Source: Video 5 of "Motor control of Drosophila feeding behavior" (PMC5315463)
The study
The authors map the muscles and motoneurons of the adult Drosophila proboscis (the feeding organ, whose parts include the haustellum, labella and rostrum). They switch small sets of neurons on or off in living flies to ask what each contributes to proboscis movement.

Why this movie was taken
It is the silencing test for one driver line, GMR18B07-Gal4, picked in a behavioural screen. Repo-Gal80 removes the line's glial expression. The remaining neurons express shibire-ts, a temperature-sensitive dynamin that blocks synaptic transmission when warm. One immobilised adult is stimulated with sucrose (200 mM, on the anterior legs according to the methods) at 22°C (permissive), then at 29°C (restrictive, after repeated stimulation to deplete synaptic vesicles), then at 22°C again. Ordinary colour video, side view, single panel, no fluorescent marker; the temperature is printed at bottom right. Playback is 0.5x speed; recordings were made at 25 or 50 frames/s. No clock or scale bar is visible in the frames provided.

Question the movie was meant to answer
How does the proboscis respond to sucrose at each temperature, which of its parts move, and does the response differ between temperatures?

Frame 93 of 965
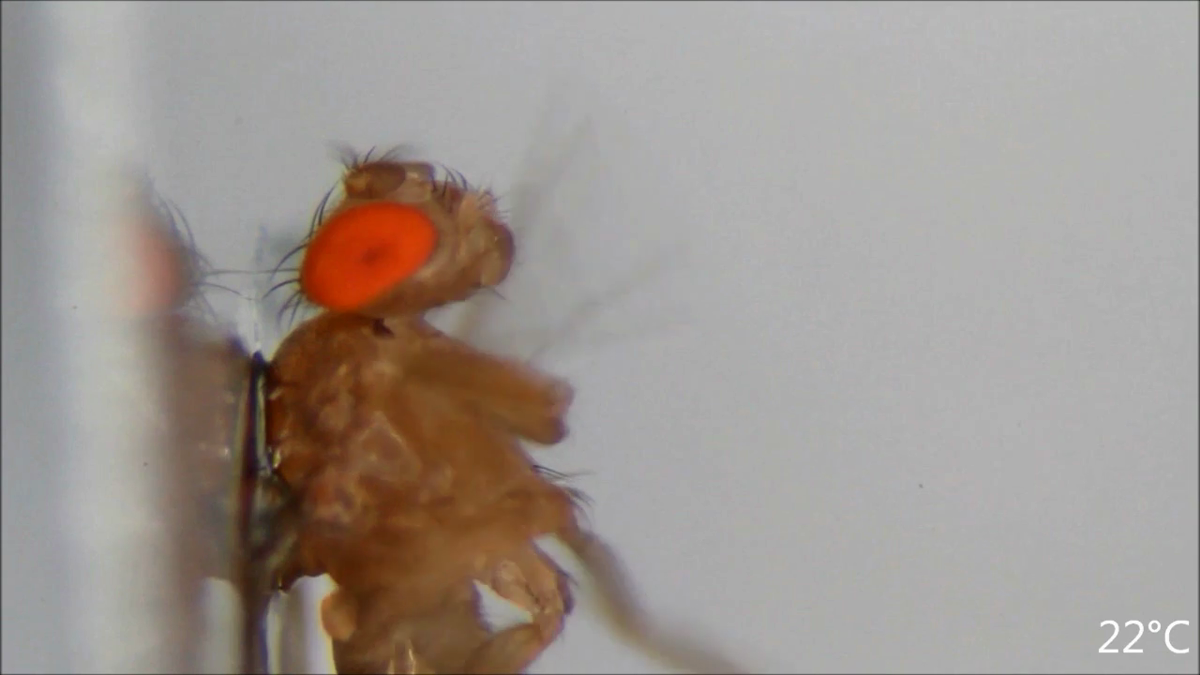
The proboscis of this fly is a jointed feeding limb: the rostrum attaches to the head capsule, the haustellum hinges on the rostrum, and the paired labella form the tip that opens onto food. From other work, sugar-sensing neurons on the legs feed into circuits in the subesophageal zone, where a small set of identified motoneurons drives the muscles. Rostrum protraction, haustellum extension, and labellar extension and spreading combine into one fast reach, and antagonist muscles then fold the organ away. Because separate muscles move each segment, losing one neuron type could remove a single component and spare the rest. GMR18B07 neurons carry shibire-ts, whose dynamin should fail at 29°C, stalling vesicle recycling so that repeated stimulation exhausts their transmitter. The test is which movement, if any, drops out, and whether it returns on cooling.

At the printed 22°C those neurons should transmit normally, making this the fly's own baseline. The proboscis appears to be at rest: no haustellum or labella project from the head, so the segments are probably folded beneath it. The faint blurred streaks before the face may be legs or the stimulus, but I cannot see sucrose contact, so this posture says nothing yet about responsiveness.

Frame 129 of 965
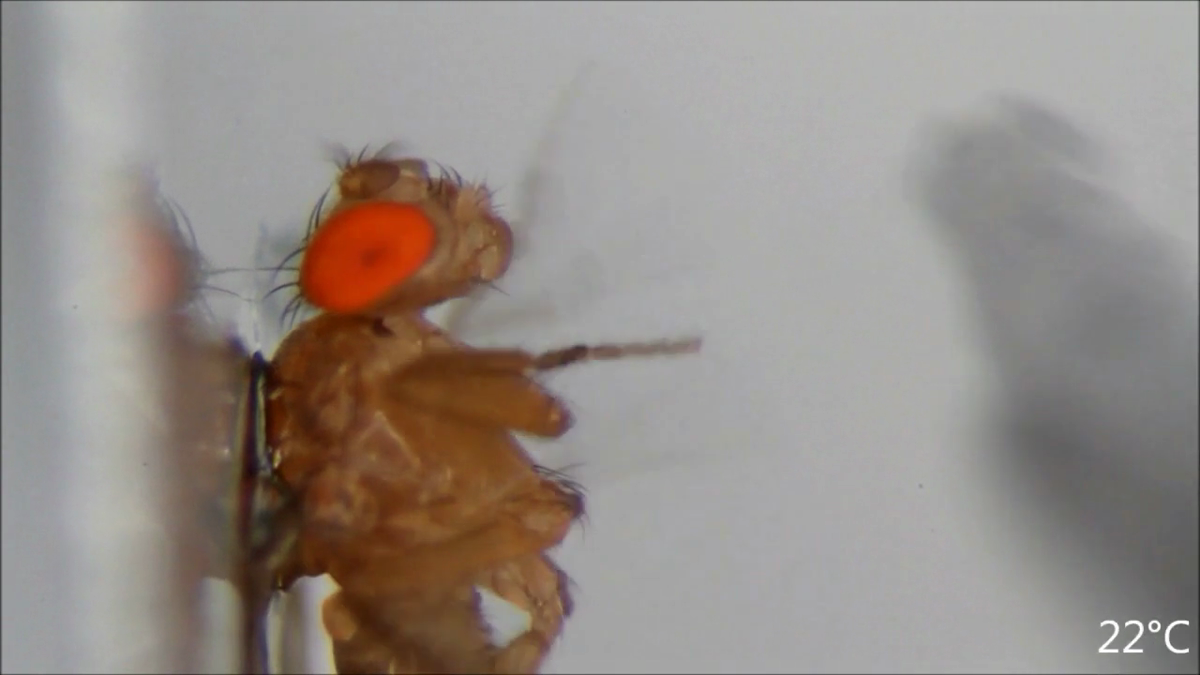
The fly is awake and driving its legs hard while its feeding circuit stays quiet. The forelegs sweep up past the face, at one point apparently across the eye, then reach forward again, while a leg lower on the thorax also swings out and back. This resolves the earlier doubt: the blurred streaks are moving legs. Leg motoneurons in the thoracic ganglia probably produce this flailing because the fixed fly has no ground under its feet. It was under way before the pale, out-of-focus object, probably the sucrose-soaked wick, approached, so it is not a response to that object.

The proboscis remains folded, with no rostrum, haustellum or labella reaching out. That fits contact chemosensation: from other work, tarsal taste neurons fire when sugar solution touches their bristles. The object is still clear of the forelegs, so its approach alone has not triggered extension, and the 22°C response remains untested.

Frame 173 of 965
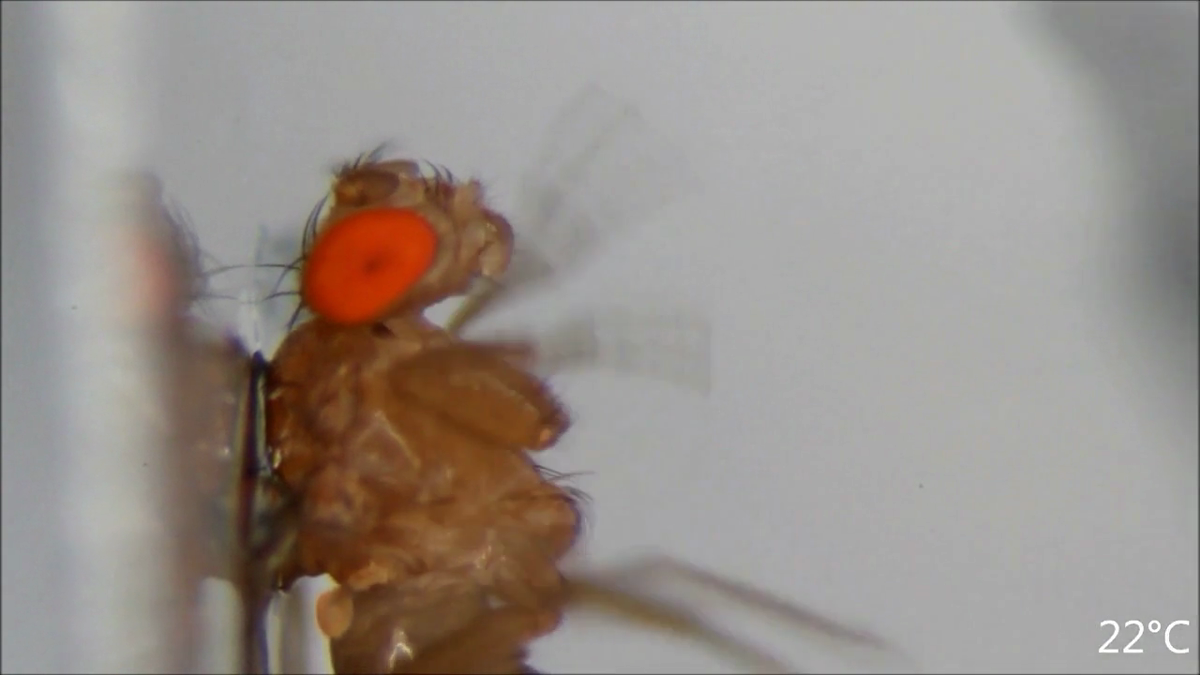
The forelegs now meet the wick, but no proboscis extension is visible. As the wick closes in, the legs change from sweeping through air to reaching: a foreleg tarsus overlaps the tip, and as the tip pulls back the foreleg stretches after it, its end still on the wick, so contact is probably real. Claws and adhesive pads may be holding on. Once the wick leaves, the legs return to fast flailing.

If the wick carries sucrose, tarsal sweet-sensing neurons have probably been stimulated, yet the rostrum stays folded and no haustellum or labella emerge. Legs partly hide the mouthparts during contact, so a small movement could be missed. Failed vesicle recycling is an unlikely cause, because shibire-ts should work at 22°C. Brief or poor bristle contact, low hunger or competing leg activity could keep the feeding motor circuit below threshold. This one touch does not define the baseline.

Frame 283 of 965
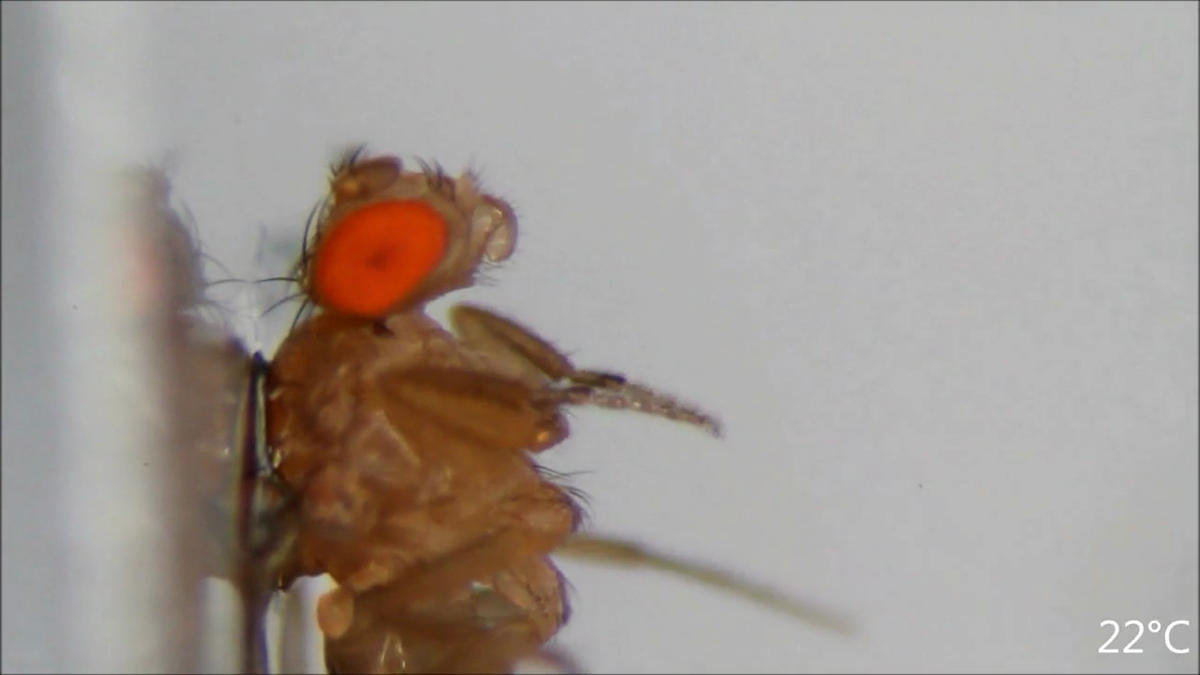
The fly's feeding circuit is working at 22°C: as the wick withdraws, the proboscis reaches out fully, twice. The rostrum swings forward, carrying the maxillary palp clear of the face, and the haustellum straightens ahead of it with the labella at its tip, about two eye lengths from the centre of the eye. The haustellum then flexes up toward the palp while the rostrum stays at least partly protracted, straightens into a second full reach, flexes again, and the whole organ folds away. Labellar spreading cannot be resolved.

Rostrum protractor and haustellum extensor motoneurons must therefore be able to drive their muscles with the GMR18B07 neurons presumably transmitting. The earlier touch was probably enough to start the response, with sugar left on the tarsi keeping sweet-sensing neurons firing, though a spontaneous extension is possible. Flexing and straightening the haustellum on a rostrum that stays out shows that the two joints need not move in lockstep, fitting separate muscle control.

With the proboscis folded, the forelegs end up held together, tarsi aligned and almost still.

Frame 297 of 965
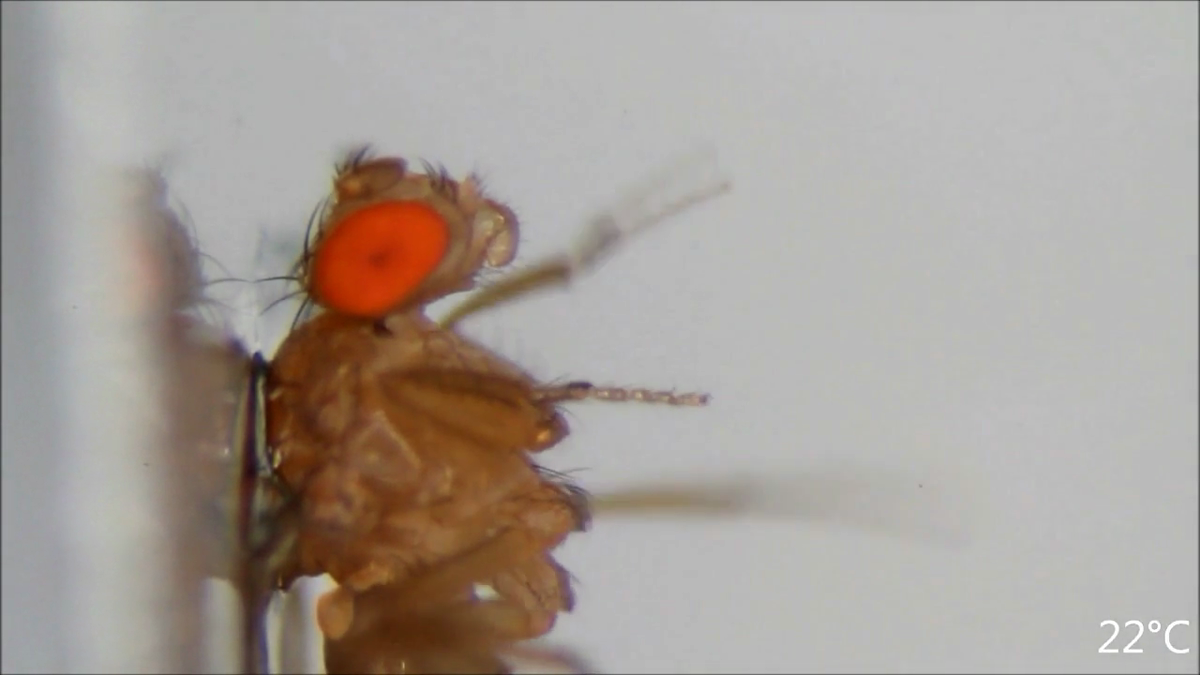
The fly's leg motor system switches from a brief pause back to active movement, while the feeding motor circuit stays quiet. The paired forelegs and the lower leg at first hold almost still. Within a few frames the forelegs part: one swings up in front of the face and straightens, while the other keeps its tibia folded against the femur and only levels its tarsus. The lower leg also sweeps out of view and back. The near-simultaneous restart suggests a shared drive, probably descending or local in the thoracic ganglia, with each leg's motoneurons still controlled separately.

The proboscis stays folded throughout, with no wick near the legs. Vigorous leg movement alone is therefore not enough to extend it here, and any sugar left on the tarsi is no longer producing visible extension. Sensory adaptation or fading contact could explain that. The fly is between responses at 22°C, which does not test silencing.

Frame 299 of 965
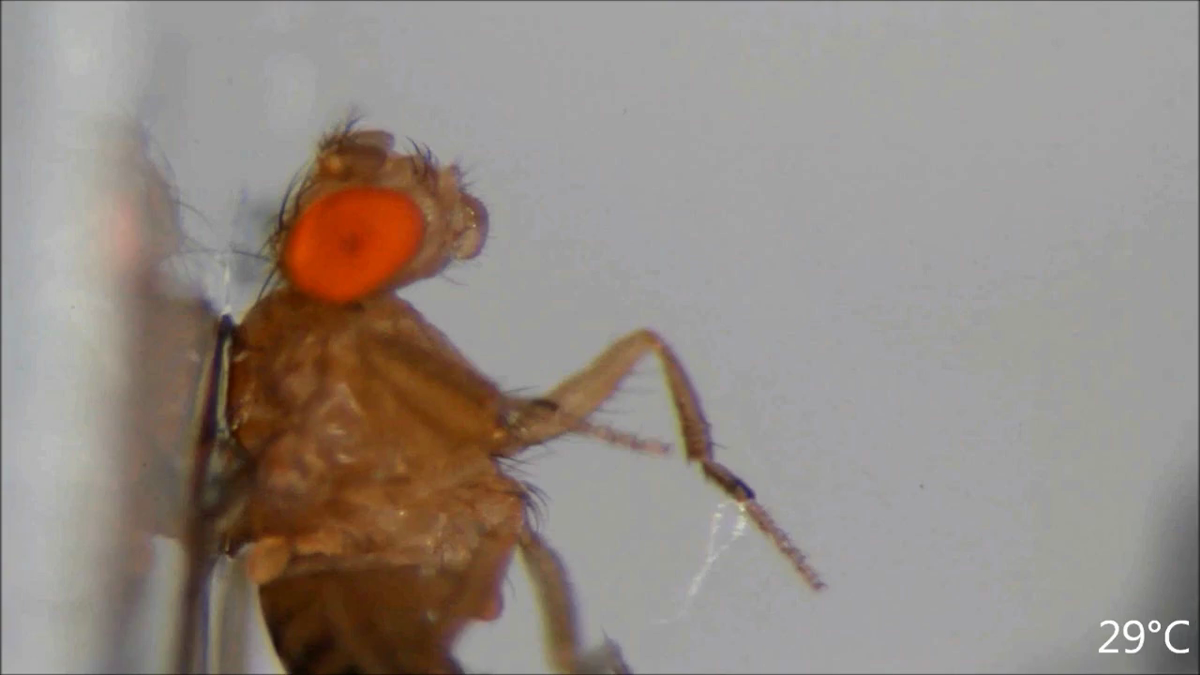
The fly is now in the restrictive phase, with its proboscis folded at rest just as it was between responses at 22°C. The printed temperature jumps to 29°C across a cut in the recording, so the new head, body and leg postures are not a movement or a rapid effect of heat. In the GMR18B07 neurons, shibire-ts dynamin should now fail to pinch vesicles back from the membrane, and the repeated stimulation described for this phase should have drained their transmitter. Neither step is visible here.

No rostrum, haustellum or labella projects from beneath the face. Losing GMR18B07 output therefore does not by itself leave the proboscis hanging out, at least at this moment, though elastic joints or other retractor motoneurons could hold it folded. One foreleg reaches forward with a bent knee and is sharply in focus, so it is probably still at this instant. No sugar contact is visible, so the silenced response remains untested.

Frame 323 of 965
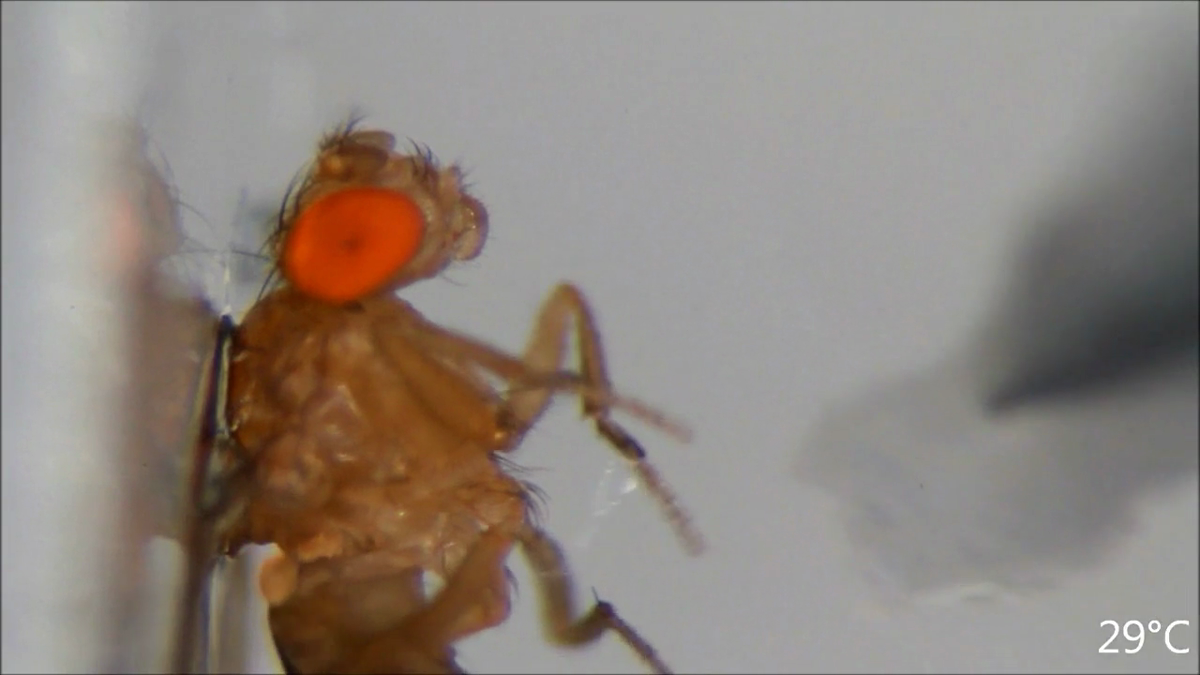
The fly's leg motor system still works at 29°C, while its feeding circuit has not yet been challenged. The foreleg holds its bent posture apart from one quick flick of the tarsus. As the wick comes near, it draws back toward the body with its knee more sharply folded, and the other foreleg moves out so that its tarsus lies across the first. A leg farther back then swings its femur across the base of the abdomen and its tarsus reaches out. Output from thoracic leg motoneurons therefore survives, so warming has not caused general paralysis. Seeing the wick or feeling air movement could have prompted the withdrawal, but spontaneous movement is equally possible. The legs are calmer than during much of the 22°C trial, which fatigue or repeated handling could explain without silencing.

The mouthparts keep the same folded outline. A clear gap remains between wick and tarsi, so sweet-sensing bristles are probably not being stimulated by it, and the folded proboscis cannot yet be counted as a failure of GMR18B07 output.

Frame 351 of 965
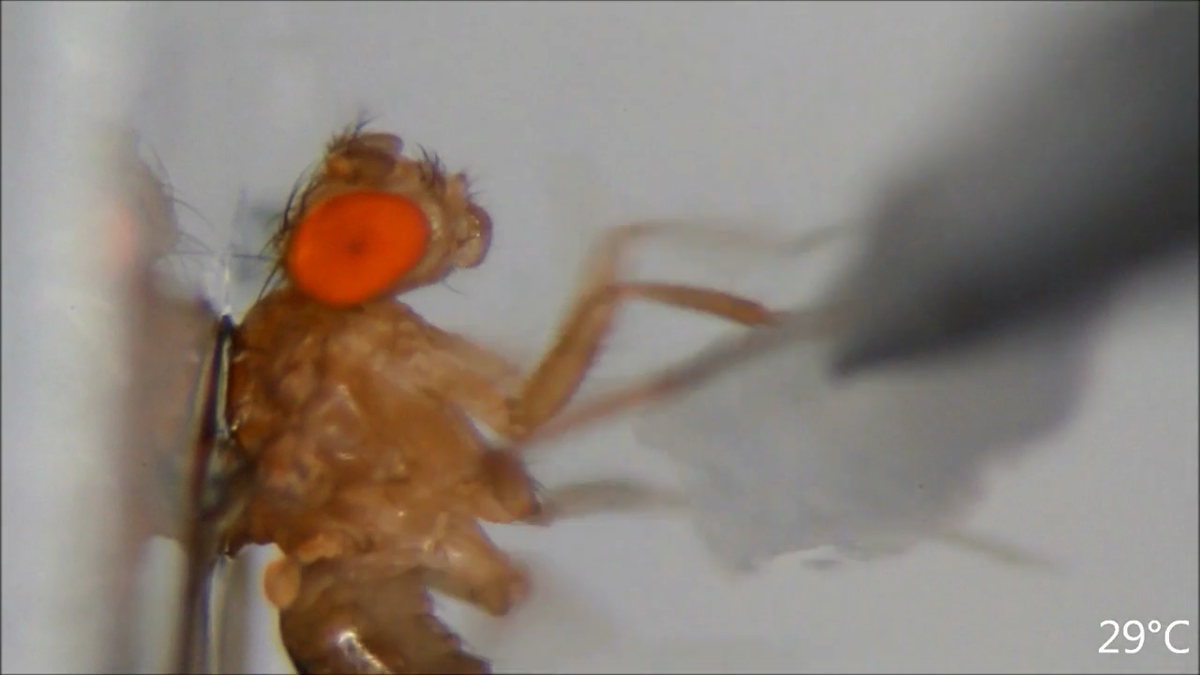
The fly's legs answer the wick vigorously at 29°C, but its feeding motor circuit has produced no visible extension. The forelegs hold nearly still until the wick reaches the nearer tarsus. About then the other foreleg whips upward past the face and a leg farther back straightens outward. Both forelegs then reach forward, their ends overlapping the wick and its holder. The onset close to apparent contact suggests that touch or taste bristles on the tarsus triggered the burst, though the approaching wick could have done so. Sensory-to-leg pathways and leg motoneurons are therefore probably still transmitting.

Sweet-sensing neurons may now be stimulated, but the out-of-focus wick makes overlap weaker evidence than firm contact. The mouthparts stay folded, with the lower face unobstructed at the end. That fits loss of GMR18B07 output, but it is too early to conclude: at 22°C the fly extended only after the wick withdrew, and repeated sugar stimulation could also have adapted its response.

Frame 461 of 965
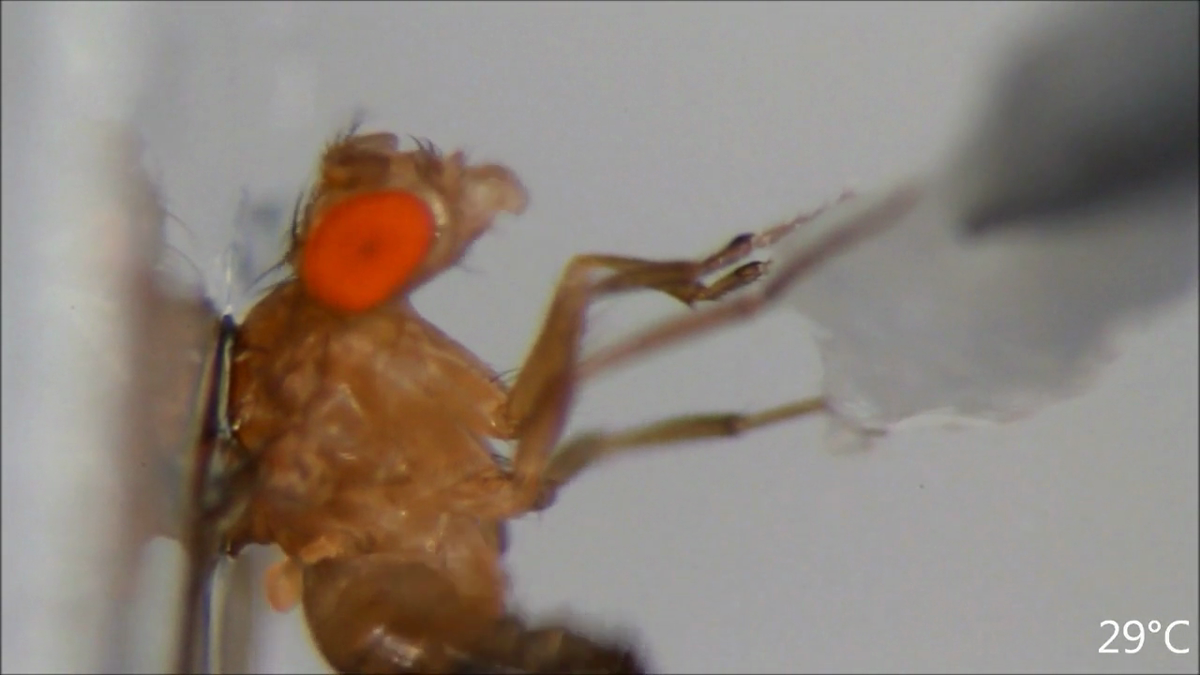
The feeding circuit does respond at 29°C, but the rostrum fails to swing out. With the legs steadied against the wick, including a tarsus at its lower edge, the distal proboscis pushes out from beneath the face and draws back about five times. Its short tip curves down, away from the antennae, and gets only about 1.3 eye lengths from the centre of the eye, against just under one when folded and about two in the 22°C reaches. The maxillary palp, which rides on the rostrum and stood clear of the face at 22°C, never lifts. Rostrum protraction is therefore the visible loss, while the haustellum and labella probably still move part way. Labellar spreading cannot be resolved.

This fits the driver line. From other work, GMR18B07 labels the motoneuron of muscle 9, the rostrum protractor, among others, and silencing that motoneuron also stops haustellum extension, perhaps mechanically, leaving labellar movement [PMC7316511]. A pure haustellum extensor failure should instead leave the rostrum out with the haustellum folded up beside the palp.

Tarsal taste input and part of the feeding command still work, so the silence just after contact was a delay. Adaptation or low motivation could also shorten the reach; recovery on cooling is the needed test. The abdomen bends outward during some pushes, suggesting wider motor effort.

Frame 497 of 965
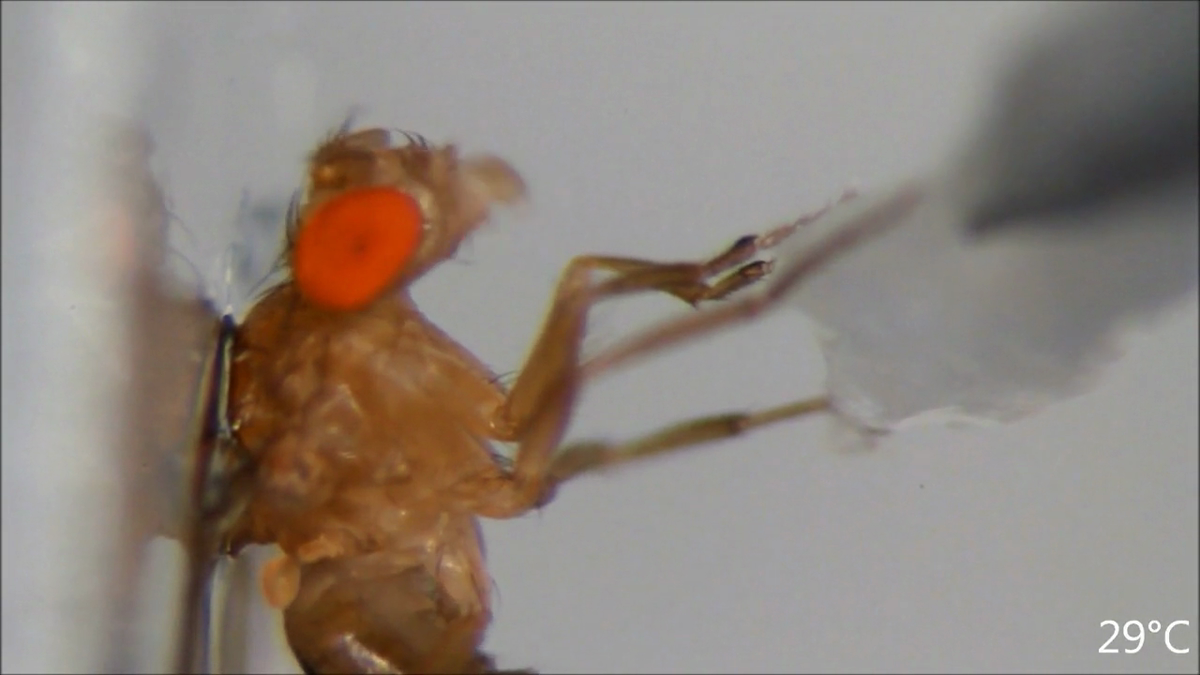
The feeding circuit keeps driving repeated, incomplete reaches at 29°C. With the tarsi still on the wick, the distal proboscis pushes out and draws back three more times, and the head nods forward with each push. The palp stays against the face and the rostrum never swings out, so each cycle is probably the haustellum and labella moving on a rostrum that remains tucked in. Every push reaches about the same distance as the earlier ones, near 1.3 eye lengths, so the drive is not visibly waning and fatigue is an unlikely cause of the shortfall.

Repetition strengthens the case for a selective defect: the command is renewed, but rostrum protraction still fails. This fits lost output to the rostrum protractor after GMR18B07 silencing, although low motivation is not excluded until cooling. The nodding may be the neck helping a reach that falls short, but that is a guess.

The abdomen gradually swings back from its outward bend while the mouthparts keep cycling, so abdominal bending is not required for each push, and my earlier link between them is weakened. The nearly motionless legs suggest steady taste contact rather than renewed touches.

